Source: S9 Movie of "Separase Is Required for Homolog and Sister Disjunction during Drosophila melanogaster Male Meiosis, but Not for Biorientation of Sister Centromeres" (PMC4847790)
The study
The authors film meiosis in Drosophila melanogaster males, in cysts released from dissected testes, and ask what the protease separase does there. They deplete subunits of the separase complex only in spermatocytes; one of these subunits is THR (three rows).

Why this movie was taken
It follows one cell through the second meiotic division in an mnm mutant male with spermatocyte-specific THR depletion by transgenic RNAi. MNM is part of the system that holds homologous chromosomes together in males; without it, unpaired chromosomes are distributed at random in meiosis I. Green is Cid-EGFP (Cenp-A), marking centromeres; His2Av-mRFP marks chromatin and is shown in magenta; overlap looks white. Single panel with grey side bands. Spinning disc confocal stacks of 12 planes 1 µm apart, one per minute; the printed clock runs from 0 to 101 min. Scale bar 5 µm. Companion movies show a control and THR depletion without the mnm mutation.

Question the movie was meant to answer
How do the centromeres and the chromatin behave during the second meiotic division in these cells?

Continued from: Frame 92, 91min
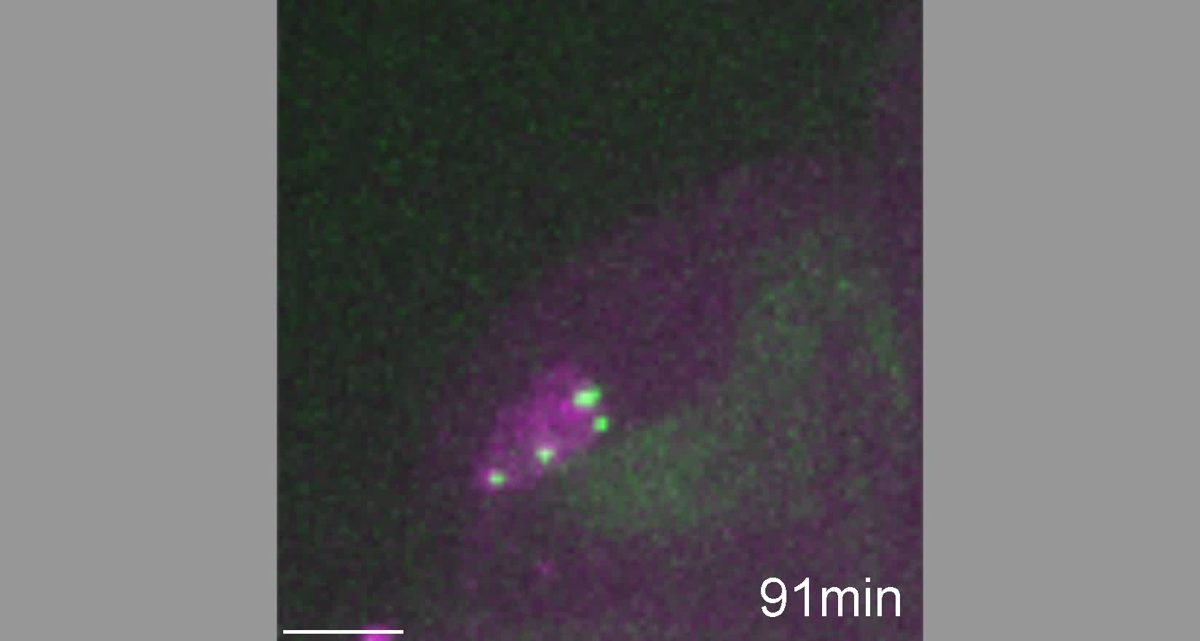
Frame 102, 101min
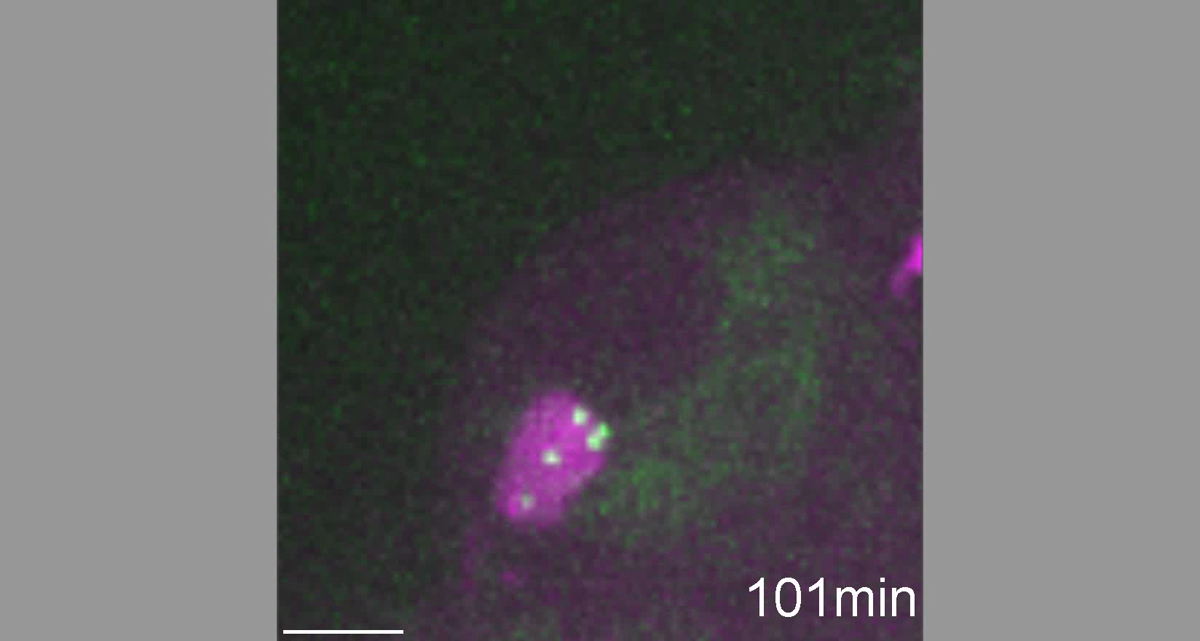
The cell appears to be leaving meiosis II with one undivided nucleus. Between 94 and 101 min the tapered chromatin rounds into a smooth, sharply bounded oval about 6 µm long, and His2Av brightens steadily from 95 min. The envelope has probably sealed around the whole mass and is concentrating histone inside, though a change in focus could add brightness. No furrow indents the part of the cell in view.

The outermost Cid foci relax further, from about 5 to 4.3 µm apart, and the tip focus that had led the chromatin now lies within it, as expected once spindle pull has gone. The nine or more foci of the plate are now bunched into about five: three at the broad end, separating and bunching only locally, and two still just over 2 µm apart toward the other end. Centromeres from different chromosomes probably share a focus, so the return to five does not mean that sisters have rejoined.

So centromeres were pulled apart but chromatin never was. Since mnm loss unlinks homologs, the connection probably lies between sister chromatids, supporting a need for separase in meiosis II. Residual DNA tangling remains possible, and cohesin itself is not labelled here.

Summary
In meiosis II, sister kinetochores attach to opposite poles, and separase then cuts the remaining cohesion so that one sister goes to each pole. This THR-depleted cell completes the early steps but not the last one. It waits with a round nucleus that swells slightly, from about 8.0 to 8.4 µm, and five stable Cid foci (0-14 min), condenses its chromosomes from about 18 min, and loses histone from the nucleus by 23-25 min. The spindle, which is inferred because it is unlabelled, gathers the chromosomes within about a minute at 32-33 min into a ragged plate that has tightened by 52 min. The five centromere units resolve into at least nine foci at 62-63 min, and two of these move off at 63-65 min. The outermost foci reach about 6.3 µm by 78 min, but the chromatin stretches with them as one body. It fades from about 61 min, is smooth from 72 min, shortens by 91 min, and becomes one rounded, brighter nucleus from 95 min. Persistent sister cohesion explains this best.

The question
The movie answers clearly for chromatin and fairly well for centromeres. Chromatin condenses and congresses (23, 39 min), is stretched between separating centromeres (78 min), and ends as one nucleus (101 min), without ever dividing. Five single centromere units become nearly ten, mostly as close neighbours across the plate, which fits five chromosomes whose sister centromeres bi-orient normally. In the companion control, sister groups then part by more than 11 µm within four minutes. Here they never exceed about 6.3 µm, and the chromatids stay joined. This would place separase's essential role in releasing cohesion rather than in attachment. However, sister identity is inferred, this is one cell, and cohesin is unlabelled, so DNA tangling is not excluded.

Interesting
First, centromeres distribute unevenly after they are pulled apart: the two leading foci hold a little under 40% of the Cid signal at 78 min. Joined sisters may sometimes be dragged whole toward one pole. I am unsure, because the foci cluster. Chromosome-specific centromere labels or tracking in 3D would tell.

Second, the cell seems to leave meiosis although its chromatin never divides. His2Av brightens about 32 minutes after centromeres start to part, much as in the companion control (about 30), so exit may not require disjunction. Entry is slower: about 40 minutes from histone leak to anaphase-like movement, against about 22 in the control and 35 in the THR-depleted cell without the mnm mutation. These are single cells. In the latter cell chromatin is drawn into two lobes joined by a thin bridge, while here it stays in one mass. I am fairly confident about the single nucleus, less about failed cytokinesis, since part of the cell is out of view. Cyclin B, lamin and myosin reporters would test this.

Third, diffuse cytoplasmic signal in the Cid channel changes from patches into an elongated band beside the chromatin by 78 min. It is probably mitochondrial: in the control the same haze lines both sides of the spindle and later gathers into a compact body beside each nucleus, like the mitochondrial nebenkern that forms after meiosis (PMC12562674). A mitochondrial marker and a control lacking EGFP would confirm it.

